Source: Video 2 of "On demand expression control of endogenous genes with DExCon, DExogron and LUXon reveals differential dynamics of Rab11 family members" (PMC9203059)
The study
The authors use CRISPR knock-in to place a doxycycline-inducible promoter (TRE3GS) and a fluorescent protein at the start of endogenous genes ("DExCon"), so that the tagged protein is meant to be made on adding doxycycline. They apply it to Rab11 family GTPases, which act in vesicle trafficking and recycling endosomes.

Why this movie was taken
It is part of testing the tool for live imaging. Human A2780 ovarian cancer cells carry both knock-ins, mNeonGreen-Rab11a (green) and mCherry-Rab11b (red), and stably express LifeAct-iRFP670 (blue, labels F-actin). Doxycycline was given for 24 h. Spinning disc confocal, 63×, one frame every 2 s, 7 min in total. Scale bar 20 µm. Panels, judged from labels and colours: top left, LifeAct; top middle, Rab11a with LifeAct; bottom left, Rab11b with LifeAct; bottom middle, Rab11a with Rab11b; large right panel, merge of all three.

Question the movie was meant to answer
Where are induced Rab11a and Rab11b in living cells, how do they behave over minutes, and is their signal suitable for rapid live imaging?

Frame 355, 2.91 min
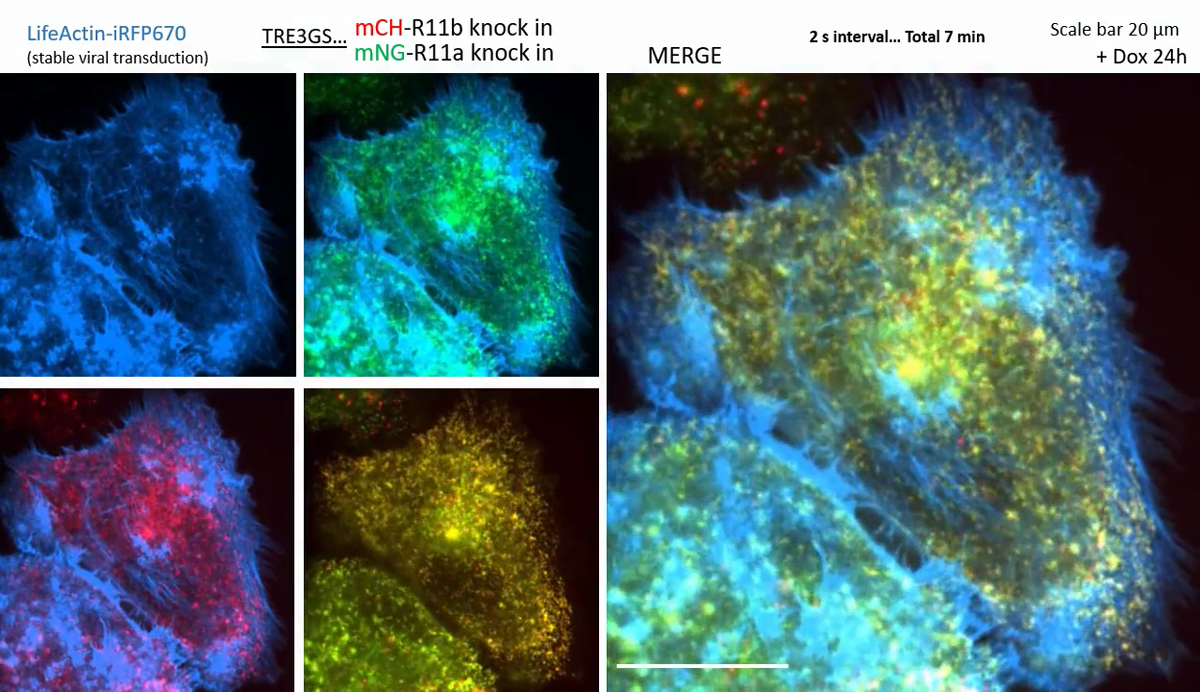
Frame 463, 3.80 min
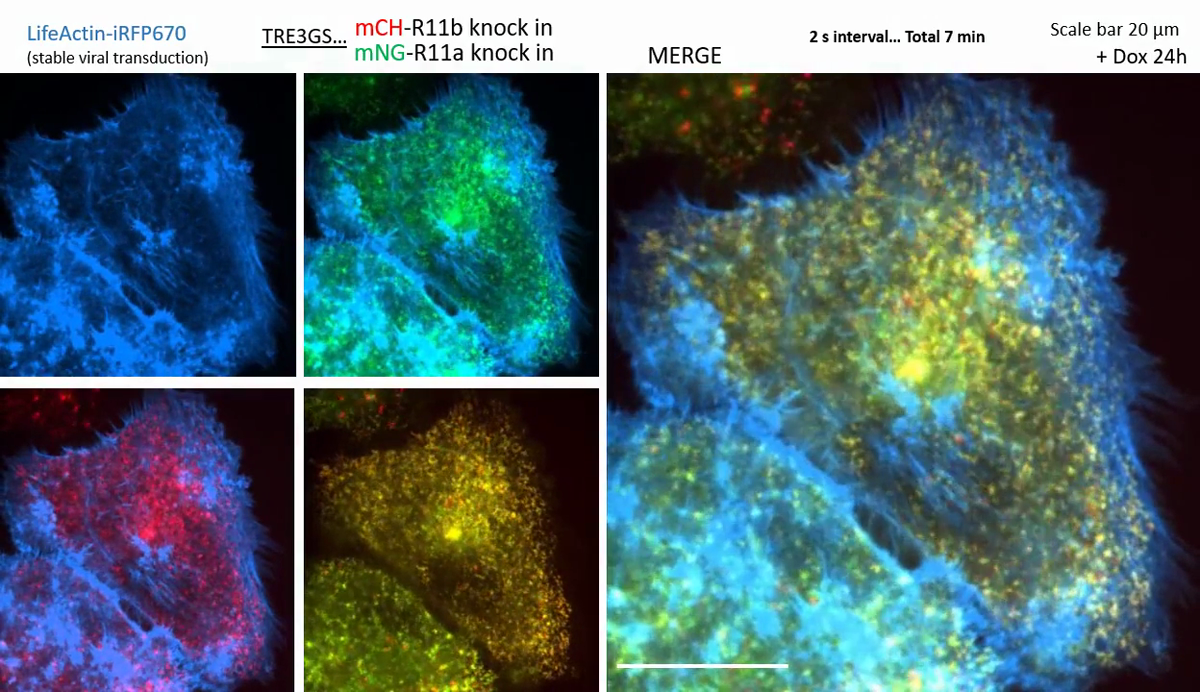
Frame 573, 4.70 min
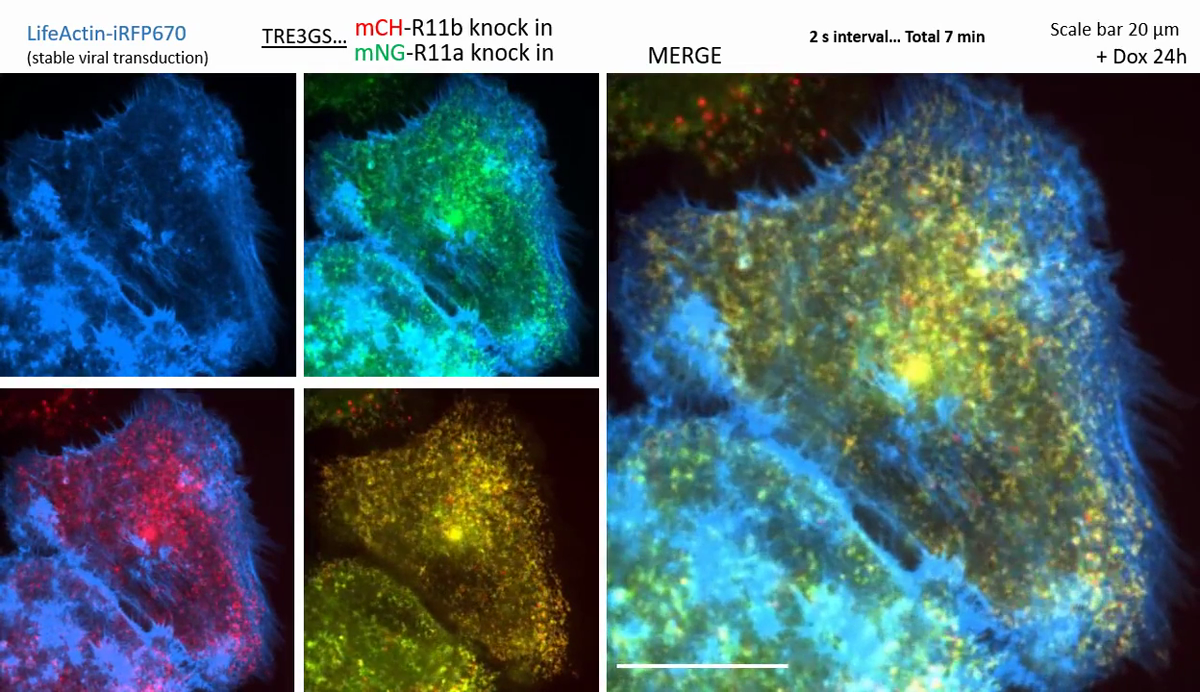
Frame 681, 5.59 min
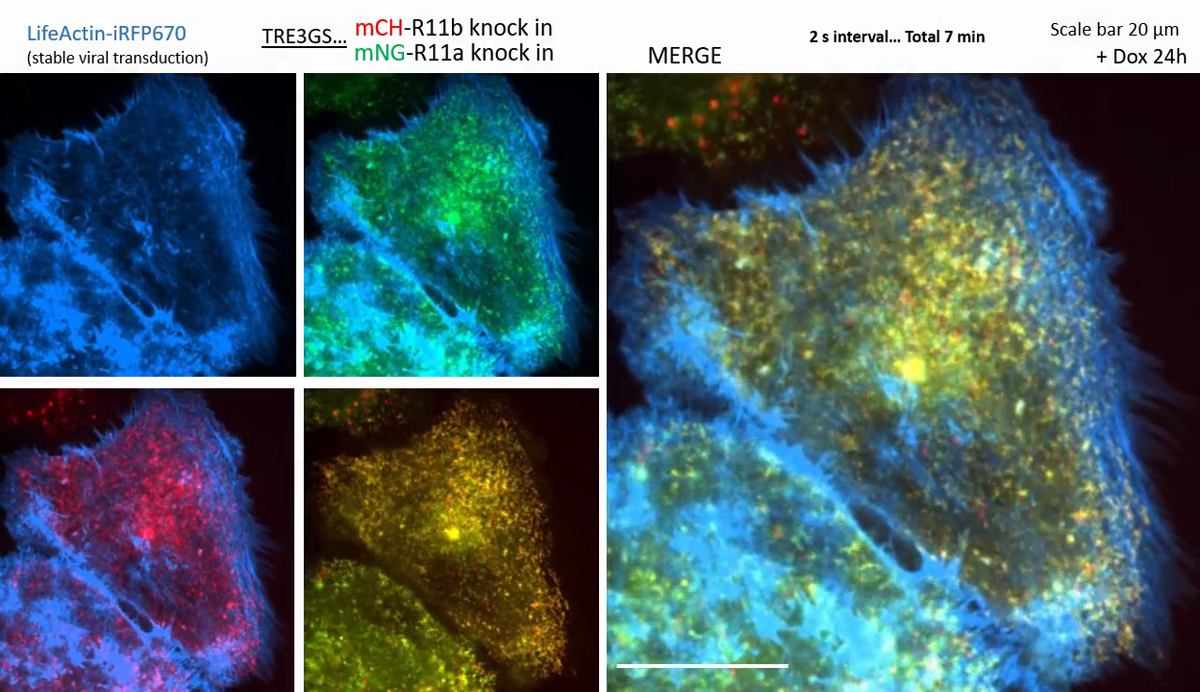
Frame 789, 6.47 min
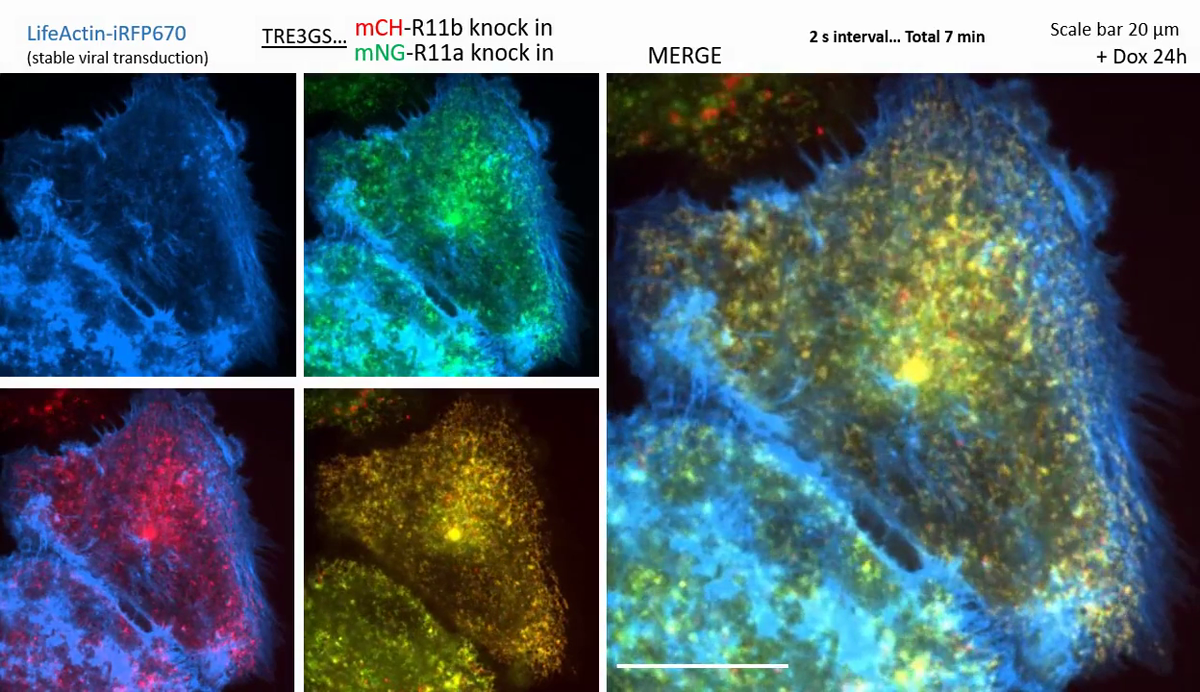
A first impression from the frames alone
An actin ring about 1 µm across forms, then Rab11a and Rab11b gather on the same spot as the actin fades. Seen: a compact LifeAct ring is present by about 4.2-4.6 min, becomes mixed with Rab11a/Rab11b signal by 4.7-5.0 min, and loses LifeAct by about 5.2 min; the notes put the Rab11 peak about 0.4 min after the actin. Known: macropinosomes and some other vesicles shed an actin coat, and recycling Rabs usually act later than early-endosome Rabs. Inference: Rab11 may be recruited directly to a small actin-coated vesicle within tens of seconds. This would be unusually early for a recycling Rab. Alternatively, Rab11 carriers may be exocytosing into, or docking at, an actin-lined membrane site. The background does not predict it, but it is one event in a region crowded with puncta.

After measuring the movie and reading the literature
Rab11 gathers on one lasting actin patch
At one of about 140 small actin spots in a single cell, a cluster of the recycling proteins Rab11a and Rab11b built up and took on the spot's shape about half a minute after the actin brightened, but Rab11 had already been there before the actin rose, and the other spots showed no such pattern.

This is one event, at 1 of 142 actin spots in one cell. No membrane, cargo, Rab5 or fusion marker, z-stack or inhibitor is available, so what the object is and why Rab11 gathers there are untested.

The first reader saw a small actin ring form and then fill with Rab11a and Rab11b as the actin faded. The gathering is real. Read from separate panels, LifeAct peaks at 282 s and Rab11 at about 310 s. The Rab11 rise beat all 300 random sites in that window, although at least one site exceeded it in absolute level. It was the largest of 142 actin spots.

Three parts of the account fail. In the LifeAct panel the early object is a two-lobed bar of about 1 by 1.4 µm; the early hole belongs to Rab11 beside it, and the merge blends the two. The actin does not vanish: about three quarters of its peak remains at 5.2 min and the patch is still visible at the end. And the order is not simply actin then Rab11. Traced back, the faint patch carried a Rab11 cluster at 178-204 s, before its actin climbed. That cluster dispersed by 245 s and a second one built up.

Is it more than passing traffic? By Rab11 rise alone, no: relocated tracks matched it somewhere in 19-25% of trials, and 22 comparable Rab11 clusters occur elsewhere, one of them near this place with no actin spot. By rise and shape together, yes: the Rab11 cluster takes the outline of the actin patch (r=0.79), and none of 300 relocation trials reproduced both. That statistic was chosen after the event was known, so I keep 25% for chance.

It is not a rule. Other actin spots showed no mean Rab11 rise (1.9 ± 1.1 against 0.5 at flanks), no lagged correlation and no shape match (mean r -0.03). The three other movies opened have no actin label.

The likeliest reading is a single true meeting of a Rab11 membrane cluster with a lasting actin patch. It may be a vesicle acquiring Rab11 or a Rab11 compartment associated with actin; the early Rab11 visit makes the second harder to dismiss.

The paper shows one still of this cell and does not discuss the event. Nearest is direct Rab11 recruitment to macropinosomes during Shigella infection. What remains new is one unproven uninfected-cell candidate. Raw channels, dextran and many events would decide it.

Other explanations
1. Actin-associated vesicle, e.g. a nascent macropinosome, gaining Rab11 (35%). FOR: 1-1.4 µm, near the edge, drifts inward (y 81 to 92), small hole in the Rab11 cluster, second Rab11 rise after actin. AGAINST: no clear actin ring in the LifeAct panel, slow actin loss, Rab11 there earlier, no cargo marker.

2. Rab11 compartment that seeds or tethers actin (25%). FOR: Rab11 on the spot at 178-204 s before actin climbs (2.2% by chance at a random site); published Rab11-Spir-myosin V link (abstract). AGAINST: Rab11 leaves before actin peaks; 15 of 22 other comparable Rab11 clusters had no clear actin spot in the preceding minute.

3. Chance overlap of Rab11 carriers with an actin patch (25%). FOR: 22 other comparable Rab11 clusters in the cell, one of them near this site at about 57 s with no actin spot; rise-only test 10-25%; hand-picked event. AGAINST: joint rise and shape test 0 of 300.

4. Docking or exocytosis at an actin-lined site (8%). No fusion marker; cannot be separated.

5. Artefact of focus or z-overlap (7%). Bleed-through is unlikely: Rab11 is read from a panel without LifeAct, and other bright actin spots show no match (mean r of the 47 bright tracks, event included, -0.06). The merge's early 'actin ring' is itself a composite of both signals.

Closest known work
Nearest, opened: PMC4868309. Rab11-GFP is directly and dynamically recruited to new dextran-labelled macropinosomes in Shigella-infected cells; the authors say this association was, to their knowledge, not shown before in other systems. Same: Rab11 on a newly made vesicle. Differs: infection, transfected Rab11, 60-s frames, cargo marker. Left as new here: only a single uninfected-cell candidate with both Rab11a and Rab11b at knock-in loci, with actin timing and no proof that it is a vesicle.

PMC7485983 (opened): Rab11A and exocyst on infection-associated macropinosomes; same differences.

PMC8590015 (opened): actin-coated macropinosomes gain Phafin2 and lose actin (Lifeact, n=21). Same: LifeAct transient on a vesicle. Differs: no Rab11 passage found.

PMC8236918 (opened): actin leads CYRI-A by 36 s, then RAB5A; no Rab11 passage found.

PMC8325962 (opened): macropinosome recycling tubules; no Rab11 passage found.

PMC12227070 (opened): A2780 with Lifeact-iRFP670; Rab25 endosomes moved to the periphery drive protrusions, and its introduction says Rab11 endosomes can nucleate actin. Differs: forced positioning, protrusions.

PMC5021521 (abstract only): Rab11 vesicles support F-actin nucleation through Spir and myosin V.

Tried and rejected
The first whole-cell screen used a mask that cut off the lobe containing the event, so its null result was not counted; the redrawn mask recovered the event as rank 1 of 142. A backward tracker jumped to a neighbouring edge structure before frame 500, so the spot was re-tracked from frame 445. The hole detector scored weakly even on the visible Rab11 ring, so its negative for LifeAct is only supporting. The merge's blue channel was rejected as an actin readout because it mixes with Rab11. My first draft favoured chance overlap on the rise-only test; the added joint rise-and-shape test went against that, and the weighting was changed.

